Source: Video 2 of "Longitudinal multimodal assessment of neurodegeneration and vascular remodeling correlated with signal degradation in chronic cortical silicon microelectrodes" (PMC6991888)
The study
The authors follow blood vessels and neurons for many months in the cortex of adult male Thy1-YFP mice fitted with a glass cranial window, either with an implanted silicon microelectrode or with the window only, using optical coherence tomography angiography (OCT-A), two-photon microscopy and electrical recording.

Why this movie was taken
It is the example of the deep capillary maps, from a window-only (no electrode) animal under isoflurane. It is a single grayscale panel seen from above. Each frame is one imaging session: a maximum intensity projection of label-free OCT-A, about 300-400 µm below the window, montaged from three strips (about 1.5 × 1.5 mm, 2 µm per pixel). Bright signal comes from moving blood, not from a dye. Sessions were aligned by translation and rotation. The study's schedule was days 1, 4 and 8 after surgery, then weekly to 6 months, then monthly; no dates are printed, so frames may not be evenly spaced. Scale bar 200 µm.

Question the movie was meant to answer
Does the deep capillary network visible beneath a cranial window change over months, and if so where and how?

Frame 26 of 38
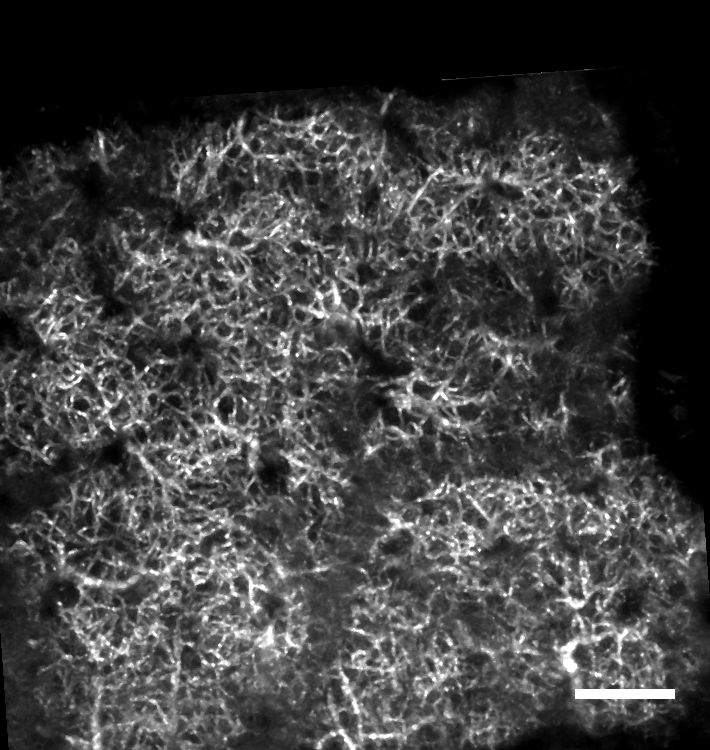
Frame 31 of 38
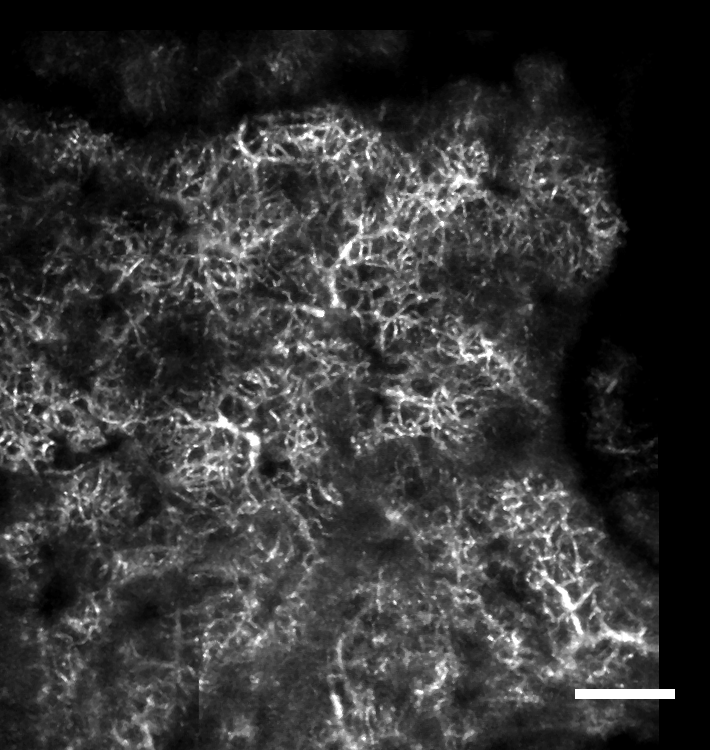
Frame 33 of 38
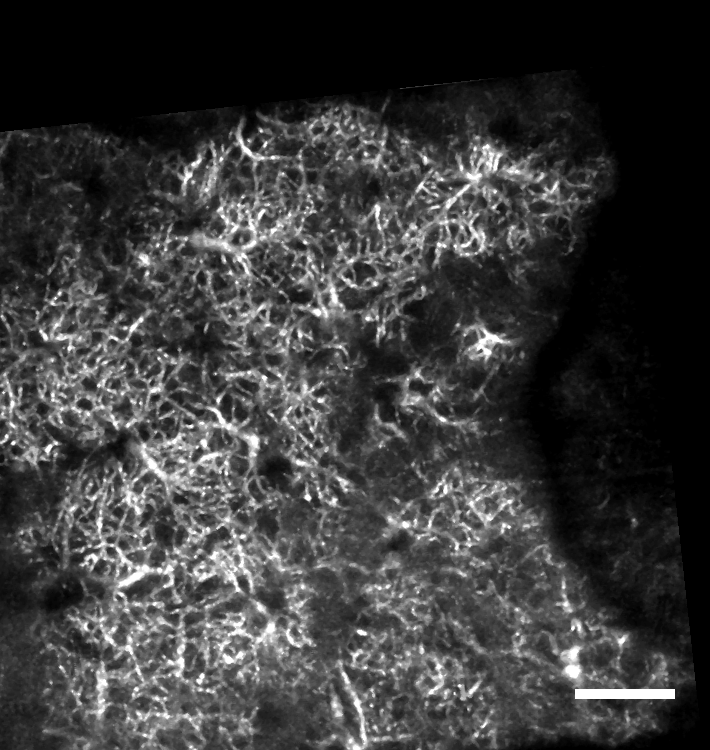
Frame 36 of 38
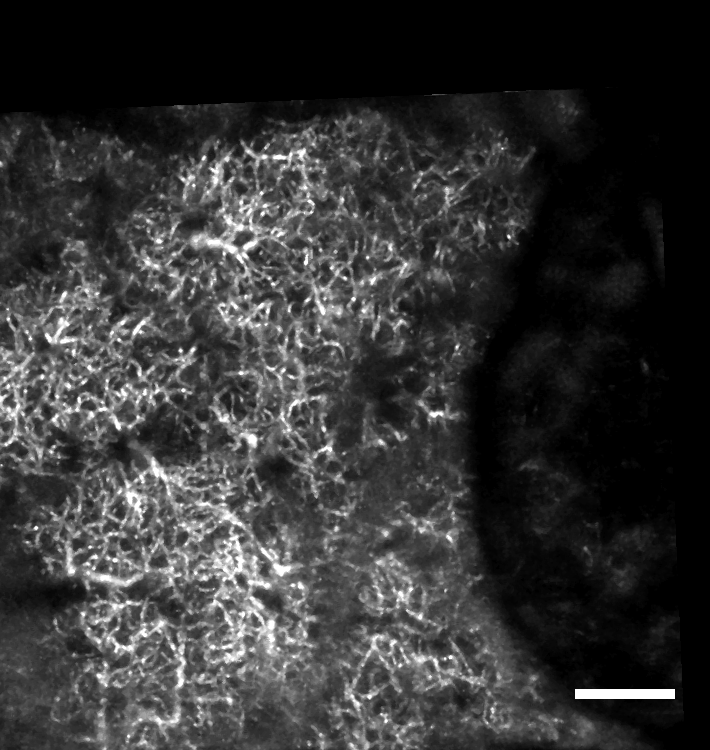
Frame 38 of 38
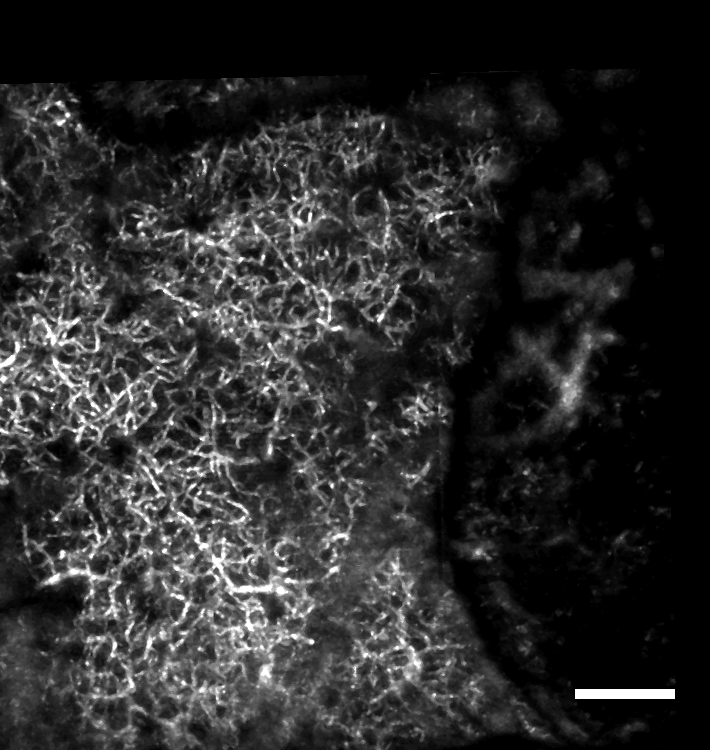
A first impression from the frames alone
A capillary-poor, diffusely bright strip precedes the border. Seen: loops around the forked vessel and in the lower territory near the border become sparse before the rim covers them. In frames 33-36 the strip is not simply dark but carries smooth background haze with few resolved loops. Inference: pure attenuation should lower vessels and background together, so raised haze with lost loops suggests added scattering from a thickening meningeal layer, a displaced sampling plane, or real loss of resolvable capillary flow beside the regrowth. Part of the haze could come from per-frame contrast scaling.

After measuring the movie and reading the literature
Strip beside regrowing tissue dims like a shadow
In this one mouse, capillaries beside tissue regrowing under a glass window faded before being covered, and relative to the rest of the picture their background faded nearly as much, which looks more like dimmed light than lost capillaries, though some loss cannot be ruled out.

The deciding tests, raw reflectance, dye imaging and vessel histology of the strip, cannot be run on these files. What follows is from display images of one window-only mouse.

The first reader saw deep capillaries thin out before regrowing tissue covered them, with a bright haze in the strip, and argued that pure attenuation should lower both together.

The thinning is real. At 24-120 um from the rim, vessel signal relative to the same tissue earlier and to the far field was below 1 in 10 of 11 sessions, reaching 0.46 in frame 37. Late rims laid on early frames gave 0.91-1.16. Followed at fixed places, signal was 0.75, 0.51 and 0.16 at two sessions before, one session before and at arrival.

The haze is real in grey level but not special to the strip. It exceeded its own baseline at 24-120 um in 3 of 11 sessions, more often farther in, while far-field haze rose 1.54-1.76-fold in frames 33-36. Relative to the field it was below 1 in 11 of 11 sessions. Without that reference, vessels fall more than haze, so the conclusion depends on it. The field-wide rise is unexplained: the floor under the plaque was raised only in frame 35, so a display offset does not account for the others, and thickened dura scattering across the window is possible.

I added a control. Simulated attenuation keeps vessel and haze ratios equal; deleting vessels to about half leaves haze at 0.83, a ratio near 0.6. The movie gave 0.97-1.14 in 7 of 11 sessions, matching attenuation, but 0.82-0.92 in frames 35-38, between the models. The simulation ignores out-of-plane flow.

Other movies are mixed. A second window-only animal (SD005) shows a border gradient. An electrode animal (SD006) shows low haze and vessels without a clear gradient. The surface map of the same mouse is dimmed less near the rim, but uses another projection.

I judge shadowing by the regrowth the main cause of the strip, about 70%, as inference. Some true late capillary loss remains possible: ratios in frames 35-38 lean that way, and surface vessels visibly remodel along the rim.

The paper reports the regrowth, calls it a surgical artefact, keeps its regions of interest away and blames some late signal loss on shadowing; its opened figures plot nothing against border distance. Nearest is a retinal study showing weak reflectance lowers background and apparent vessel density together. What is left as new is the width and lead time of the strip in one animal.

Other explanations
(1) Real loss or slowing of resolvable capillary flow, alone or dominant: about 13%. For: ratio 0.82-0.92 in f35-38; fork sector f36 at 120-200 um has vessel 0.47 and haze 0.68; surface vessels remodel along the rim. Against: simulated deletion gives about 0.6 at similar vessel loss.
(2) Added scattering specific to the strip: about 5%. Against: normalised haze below 1 in 11 of 11 sessions. Field-wide added scattering, the reader's idea moved to the whole window, is not excluded as the source of the haze.
(3) Displaced or tilted sampling plane: about 7% as main cause. For: fork territory (field-normalised vessels) swings from 0.78-1.04 in f30 to 1.35-1.38 in f31 and 0.67-1.09 in f32. Against: a gradient that follows the advancing rim. f31 was a globally poor session, so its swing is weak evidence.
(4) Shadow or tails of remodelled surface vessels: about 5%. SD001 f33-38 shows them along the rim; not measured separately.
(5) Contrast scaling or motion noise: explains f35's raised floor, not the strip, and not the field-wide haze of f33, f34 and f36.

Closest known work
PMC5015963 (opened): nearest. In retinal OCT-A, static background decorrelation rises with log reflectance and apparent vessel density falls where reflectance is weakened by vitreous opacity, pupil-edge vignetting or neutral-density filters. Same: weak signal lowers background and vessels together and mimics vessel loss. Differs: retina, different algorithm, no regrowth.
PMC6991888 (source, opened): reports regrowth and shadowing; no distance profile.
PMC11899147 (opened, passages): tail artefacts of surface vessels hide deep cortical vessels; no regrowth.
Search listings only: PMC13336979, PMC7339873, PMC8155166. The paper's ref. 22 (Hammer et al.) was not found.
Left as new: only a measured width (about 150-300 um) and lead time of the dimmed strip in one animal.

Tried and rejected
My first draft credited display scaling or noise for the field-wide haze; rejected except for f35. It also treated co-falling haze and vessels as decisive without a control; a check supplies one and shows f35-38 are intermediate. SD006, first called similar by eye, shows no clear border gradient when measured. One rim threshold failed in f35. Null haze drifted to 1.2-1.29 in f16 and f18. f38 registration failed. SD001 fine-vessel ratios above 1 near the rim are not used, being dominated by bright vessels along it.

